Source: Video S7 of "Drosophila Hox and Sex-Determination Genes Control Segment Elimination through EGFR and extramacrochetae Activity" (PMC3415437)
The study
Adult Drosophila females have a seventh abdominal segment (A7) and adult males do not. The authors film living pupae to learn what cells of the male A7 do and which genes are involved. The pupal epidermis contains large polytenic larval epidermal cells (LECs) and small diploid histoblasts, the precursors of adult epidermis.

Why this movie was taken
To test non-muscle myosin II in the A7. The male pupa (His2A-RFP/+; MD761-Gal4 UAS-GFP/UAS-MbsN300) expresses in the A7 a constitutively active myosin binding subunit, part of the phosphatase that inhibits myosin. Green (GFP) marks the A7, where MbsN300 is also made; red (His2A-RFP) marks nuclei. Moving macrophages or hemocytes give a strong red signal that can hide histoblasts. Posterior is at the top, where the genitalia lie. Single panel, confocal maximum projections, about 34-40 h after puparium formation, one frame per 10 min (31 frames would span about 5 h). No scale is given. The paper pairs it with a control movie without MbsN300.

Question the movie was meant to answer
When myosin II activity is lowered in the male A7, what do its larval cells and histoblasts do over this period?

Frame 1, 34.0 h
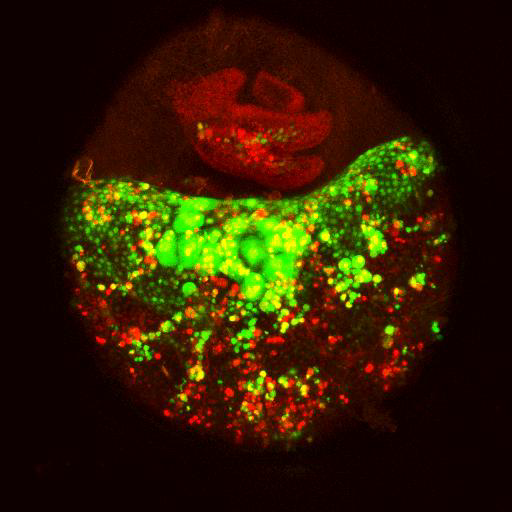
The male A7 epidermis is partway through replacing its larval cells. Giant polytenic LECs, packed with GFP, still fill the dorsal midline just anterior to the genitalia, while fields of small, closely spaced GFP-positive histoblasts flank them on both sides. In other abdominal segments, histoblasts proliferate and spread toward the midline as LECs constrict apically, drop out basally, die and are engulfed by hemocytes. The male A7 has a further task: it must disappear as a segment, so its histoblasts also have to be lost or displaced.

Both apical constriction and tissue contraction normally draw on actomyosin tension. MbsN300 should keep myosin phosphatase active, leaving the myosin regulatory light chain less phosphorylated and the motor weaker throughout the GFP domain. In other abdominal LECs, MbsN300 enlarges the apical area and delays closure, although many LECs still delaminate (PMC7132776). The test is whether LECs can still leave, and whether histoblasts can still close the midline and be removed.

The segments anterior to the A7, which should not make MbsN300, already show hardly any sheet of large LEC nuclei, only hemocytes over a fine-grained epidermis. A broad LEC island confined to the A7 therefore suggests locally delayed clearance, although one frame cannot show a rate. Rounded GFP bodies, many overlapping His2A-RFP, lie beside the LECs and well anterior to the A7; these are most likely hemocytes carrying engulfed LEC remains. Hemocytes also hide some histoblasts, so gaps in that field are not evidence of loss.

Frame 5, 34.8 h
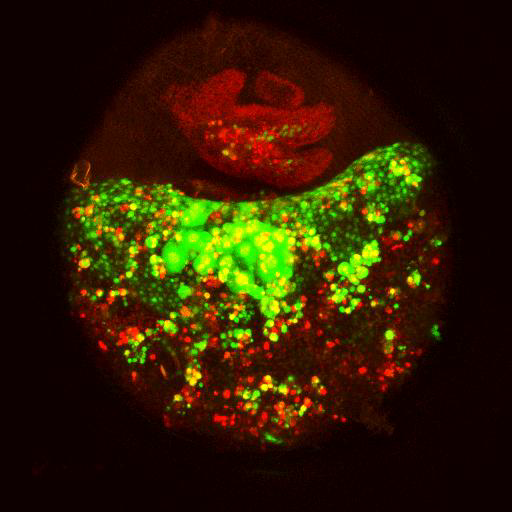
The LEC island of the male A7 is compacting, though no loss of an LEC can be seen. The midline island has narrowed and packed together slightly. A rounded LEC at its anterior edge has flattened and lost its separate outline, and the dark gap around a central LEC has largely closed. The LECs are probably being squeezed together as neighbours shrink or drop out, but no LEC can be followed through a complete basal exit. Residual myosin activity, pushing by histoblasts or death-driven removal by hemocytes could each contribute.

Hemocytes are the most active cells here: RFP-positive bodies rearrange over and around the LECs, and many also carry GFP, consistent with repeated engulfment of A7 debris. Since they cover part of the island's edge, the narrowing is only approximate.

The histoblast fields remain on both flanks with LECs between them, so the midline has not closed. The patchier left field is partly masked by hemocytes and does not show histoblast loss.

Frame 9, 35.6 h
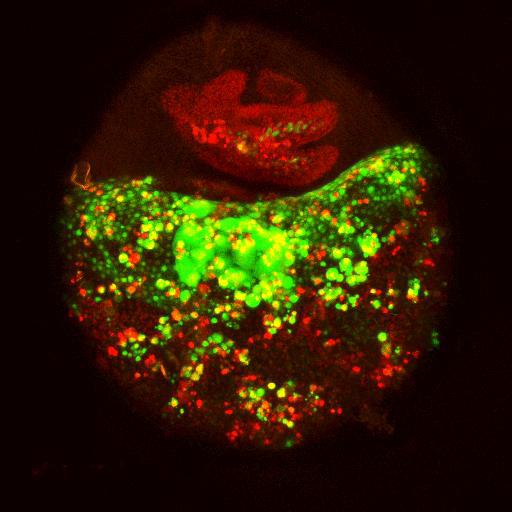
The male A7 still keeps most of its midline LECs, and over this interval they change shape more than they leave. On the left of the island, the separate rounded LECs flatten against one another and become angular, and by 35.6 h they form a compact block drawn slightly toward the midline. The anterior tail of the island also shortens, and the LEC beside the genitalia looks smaller, possibly starting to exit, though I cannot follow any LEC to complete loss.

My earlier reading of gap closure as squeezing is not the only one: with weaker actomyosin tension, LECs could also spread into spaces. Persistence of this broad island would fit poor apical constriction under MbsN300, but needs the control.

Hemocytes keep rearranging. The cluster of rounded GFP-bearing bodies right of the LECs loosens, probably as debris-loaded hemocytes move apart. Histoblasts still flank the LECs, with no midline closure or clear loss from the A7.

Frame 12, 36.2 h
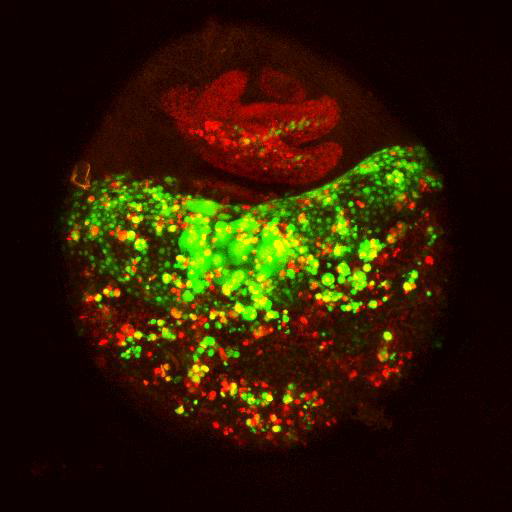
The midline LECs are separating from one another, but none can be seen to leave. The continuous block of LECs opens up from about 36.0 h: gaps appear between the left-hand LECs and the central ones, leaving several rounded cells with their own outlines, while the island's left edge moves slightly toward the midline. The main cells of 35.6 h, the left block, the central and anterior LECs and the right-hand mass, can all still be recognised at 36.2 h. Separation without exit would fit LECs that pull weakly on their neighbours, but some gaps may only be hemocytes moving off or over cells.

Small GFP-rich bodies, many overlapping His2A-RFP, crowd the anterior edge, as expected if hemocytes are carrying LEC fragments there.

The LEC beside the genitalia is still present and about as large, so my suggestion that it was starting to exit is not supported.

On the left flank, a regular field of histoblasts shows more clearly as hemocytes shift, which supports masking rather than loss. Histoblasts remain on both sides of the LECs, with no midline closure.

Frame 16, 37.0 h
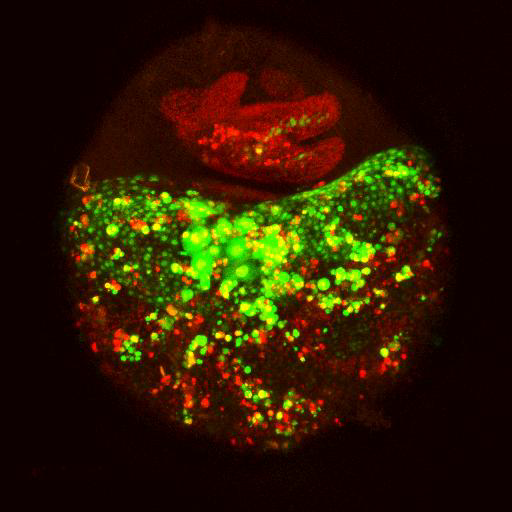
The A7 keeps its LECs over this interval, and several stay broad, as expected if weakened myosin impairs apical constriction. The LEC beside the genitalia is angular at 36.2 h, rounds up by 36.6 h and has an irregular outline by 37.0 h, with hemocytes against and over it. Its bright cytoplasm is still in place, so this is a change of shape or partial masking rather than demonstrated breakdown or basal exit.

At the island's anterior side, a large LEC becomes visible from about 36.6 h as a bright round nucleus in a wide, dimmer halo of cytoplasm. It was probably uncovered as hemocytes moved off, and it shows little sign of constriction. The central LEC also shows a distinct nucleus at 37.0 h. Hemocytes bearing GFP and His2A-RFP gather just anterior to the island, then partly separate from it, so some of the earlier "anterior tail" was probably hemocytes rather than LECs.

Histoblasts remain in regular fields on both flanks. The island is about as wide as before, so the midline is not closing measurably.

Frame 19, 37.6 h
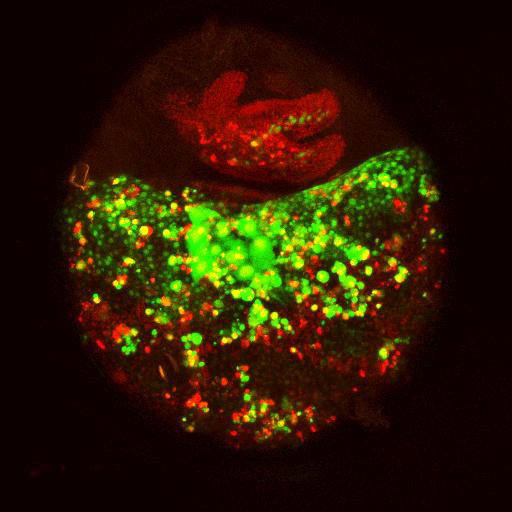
The A7 still holds a core of broad LECs at the midline, so lowering myosin activity leaves larval cells that have not constricted away by 37.6 h. As the hemocyte cluster on the island's right side disperses, it uncovers a large LEC with a distinct round nucleus and wide cytoplasm by 37.4 h. This cell was probably there all along, and the island's apparent narrowing on that side is mostly hemocytes leaving.

The LEC beside the genitalia rounds up, then spreads into a bright, angular cell touching the left-hand block. LECs here may change shape reversibly without exiting, although hemocytes over this cell exaggerate the change.

The anterior LEC is the better candidate for constriction: its dim halo of cytoplasm narrows around a nucleus that stays distinct, although spreading neighbours may cover part of it. The central LEC is clear at 37.2 h and then crossed by His2A-RFP-bearing bodies, which blur its nucleus and outline. A cell of similar size still lies beneath them at 37.6 h, so masking explains this better than loss. A small dark gap is now open between the central LEC and the LEC on its genital side.

Histoblasts persist on both flanks, still separated by LECs, with no clear loss or midline closure.

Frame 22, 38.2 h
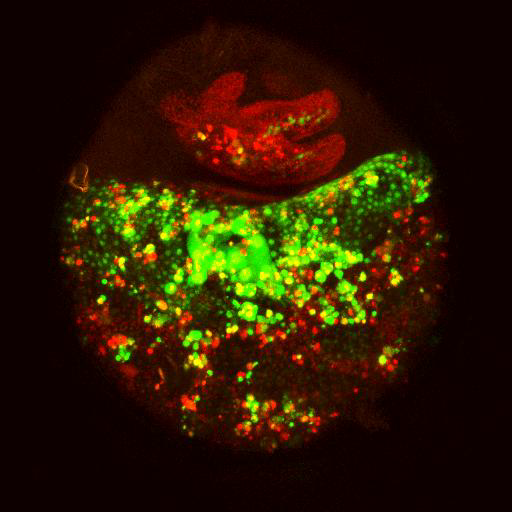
The A7 probably loses an LEC here, the first in this movie whose disappearance can be traced. The LEC that touched the genital border, broad and angular at 37.6 h, narrows at 37.8 h, is a small rounded body at 38.0 h, and has only GFP-rich bodies in its place by 38.2 h. This fits rounding and breakdown or engulfment, though basal exit in depth cannot be seen.

The sheet also opens from within. The small gap on the genital side of the central LEC lengthens into a slit at 38.0 h and widens by 38.2 h, with a few hemocyte-like bodies inside it. In a maximum projection, such a gap means no strongly GFP-positive cell at any imaged depth. It lies beside the central LEC rather than in its place: an LEC with a distinct nucleus is again visible there at 38.0 and 38.2 h.

The LEC on the genital side of the gap is round at 37.8 h, angular against its right-hand neighbour at 38.0 h and an irregular mass with His2A-RFP-bearing bodies over it by 38.2 h, probably under hemocyte attack. The lateral LECs stay broad and the island's outer width barely changes, so clearance is not drawing its margins together, as expected with weak contractility. Histoblasts persist on both flanks, without midline closure.

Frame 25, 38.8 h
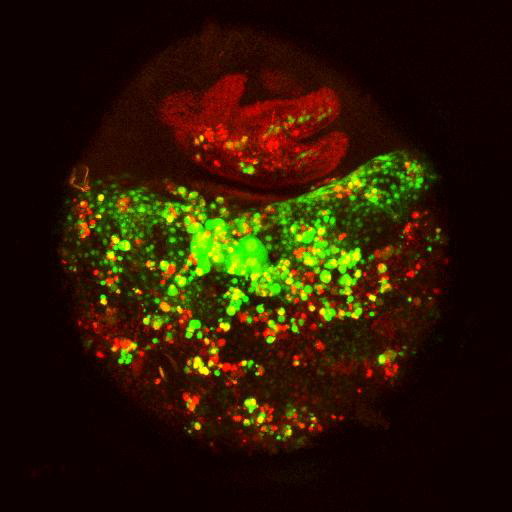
The male A7 is down to fewer intact LECs, so clearance continues even with MbsN300 present. The ring seen at 38.2 h breaks up. Its genital side becomes rounded, GFP-rich bodies, many overlapping His2A-RFP, and by 38.6 h the remainder is a left block and a right-hand mass. The central LEC moves against its right-hand neighbour by 38.4 h and the two, each with a round nucleus at 38.6 h, form most of that mass. The former gap is thus closed partly by LECs coming together and partly by hemocytes and debris crowding between the mass and the left block. The anterior LEC, still distinct at 38.2 h, is covered by hemocytes at 38.4 h and no longer separable, so whether it left or joined the mass is unclear.

The left block shortens and looks knobbly, probably from engulfment, though overlying hemocytes could exaggerate this. The right-hand mass changes from tall and angular to a smooth dome, still broad. This rounding suggests detachment or altered tension but not completed apical constriction.

Small, dim GFP-positive nuclei lie directly anterior to the LECs, and others now show on the mass's genital side, so histoblasts reach close to the midline there. LECs still occupy the midline, and histoblasts show no clear loss.

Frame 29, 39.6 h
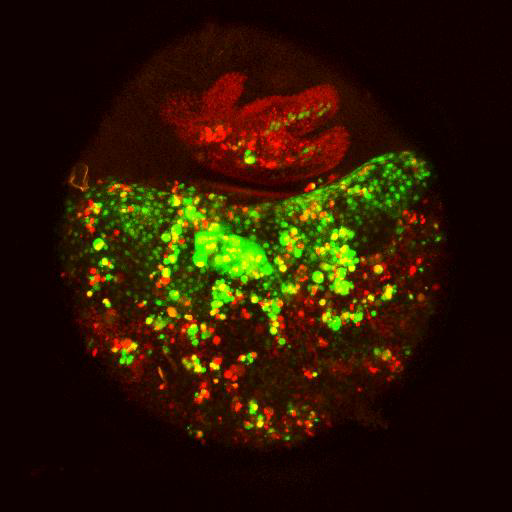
The last midline LECs of the A7 now form one compact remnant under hemocyte attack, while histoblasts come into view around nearly all of it. The right-hand mass loses its dome shape by 39.0 h, stretches obliquely and joins the left block by about 39.4 h. That re-spreading weakens my suggestion that its rounding marked detachment. His2A-RFP-bearing bodies now stud its surface and its nuclei are no longer distinct, probably because hemocytes cover or are eating into these cells.

The left block loses its genital-side lobe between 39.2 and 39.4 h, when smaller GFP-rich bodies lie there instead, consistent with hemocytes moving off or carrying away LEC fragments. Small histoblast nuclei then show between the LECs and the genitalia; migration and unmasking could both contribute.

The remnant spans about the same width as at 38.8 h, but its bright area falls by roughly a third, mostly on the genital side, and part of that is departing hemocytes. Loss from one edge without the margins drawing in fits piecemeal removal better than coordinated contraction, as reduced myosin activity predicts. Histoblasts remain abundant, with no sign that the A7 is losing them.

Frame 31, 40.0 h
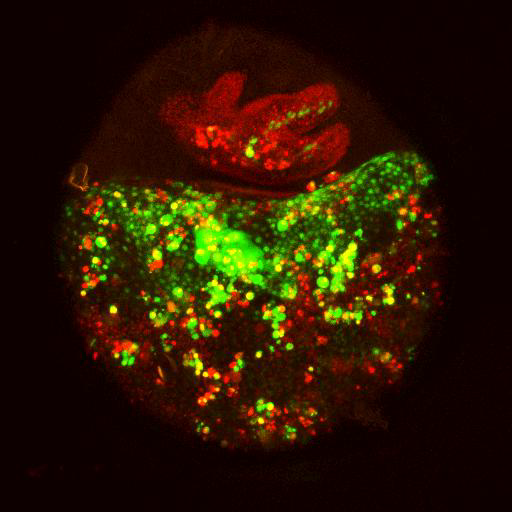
The male A7 ends the movie with larval clearance unfinished: a compact LEC remnant still sits at the midline, and histoblasts persist around it. The remnant keeps its bulk, with no measurable fall in area over this short interval, although its anterior-right tip blunts by 39.8 h. A rounded GFP-rich body lies at that edge and is more distinct by 40.0 h, probably an LEC fragment or a hemocyte carrying one. His2A-RFP-bearing bodies still cover the surface and gather on its genital side, consistent with continued engulfment, while the left edge hardly moves. Visible constriction of whole cells is not under way.

As hemocytes shift on the right flank, they expose a more continuous histoblast field reaching close to the remnant; unmasking explains this better than rapid migration. Over the whole period, LECs go slowly and unevenly, and histoblasts remain in the A7 without clear extrusion. In the control movie without MbsN300, the LEC island instead draws in from all sides to about a sixth of its area in the same number of frames, and the GFP-marked A7 halves, against a loss of only about 15% here. Those differences fit a need for myosin II in both LEC clearance and the shrinking of the segment, though one pupa of each, at perhaps different stages, is a small sample.

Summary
The male A7 has to replace its giant larval cells and then disappear as a segment. Both tasks probably need actomyosin tension, which MbsN300 should weaken. At 34.0 h, a broad island of GFP-rich LECs fills the dorsal midline and touches the genital border, with histoblast fields on both flanks, while the segments just anterior already show hardly any LECs. By 35.6 h the LECs are packed and angular, and from 36.0 h they separate from one another. Several still have wide cytoplasm and distinct nuclei at 37.6 h. The LEC at the genital border collapses to a rounded body by 38.0 h, and a gap opens beside the central LEC, which survives to join its right-hand neighbour. The island is down to a left block and a right dome by 38.8 h and is one remnant at 40.0 h. From first to last frame it narrows to roughly half its width and loses about 60-70% of its bright area, slowly and irregularly. Hemocytes carrying GFP suggest engulfment throughout, but they also mask cells. Histoblasts persist, and by 40.0 h they also lie between the remnant and the genitalia.

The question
With myosin activity presumably lowered, LECs still shrink in number and area, but some remain at the midline at the end (34.0, 37.6 and 40.0 h; about five hours at 10 min per frame). No LEC can be followed through apical constriction to exit: one anterior LEC narrows around its nucleus between 36.8 and 37.6 h, then vanishes under hemocytes. Histoblasts stay in the A7 on both flanks, the two sides have not fully met, and there is no clear histoblast extrusion (38.8 and 40.0 h).

The control movie makes the comparison. There, many smaller, tightly packed LECs draw together and their island falls to about a sixth of its area in 31 frames, then disappears. The GFP-marked A7 halves over those frames, against a loss of about 15% here. In the control the A7 LECs also go before the anterior ones; with MbsN300 they outlast them. LECs are fewer and larger here, as in other segments, where MbsN300 increases apical area and delays closure while many LECs still delaminate (PMC7132776). So lowered myosin probably slows and disorganises LEC removal without blocking it, and impairs elimination of the segment. The limits are one pupa of each, stages that may not match, different GFP levels, hemocyte masking, no apical membrane marker, and an ending before the histoblasts' final fate; a small remnant is still present in the control after 31 frames too.

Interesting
1. Histoblasts appear between the LECs and the genital border, where LECs touched it at 34.0 h. Midline replacement may proceed from posterior as well as from the flanks; a membrane-labelled male without MbsN300 also has small cells on the genital side of its last LECs. Confidence is moderate, since unmasking contributes. Tracking histoblast nuclei in single planes, with hemocytes ablated, would test it.

2. LECs may change shape reversibly: the cell beside the genitalia rounds up, spreads again by 37.6 h, and only then collapses. Weak tension might let cells start to detach and then recover before they finally go. Confidence is low to moderate because hemocytes overlie it. An E-cadherin or membrane marker and a myosin reporter, with and without MbsN300, would show whether apical area pulses without net constriction.

3. Small GFP-positive spots form a row along a genital lobe that keeps its place from 34.0 to 40.0 h while hemocytes move around it. That favours resident cells in which MD761-Gal4 is active. The genitalia also hardly turn here, whereas the control's turn visibly. Genital rotation needs myosin II and normally ends at 36-38 h (PMC4682055), so MbsN300 outside the A7 might have stalled it, or this pupa may simply have finished. Confidence is low; an earlier start and a driver-expression map would distinguish these.

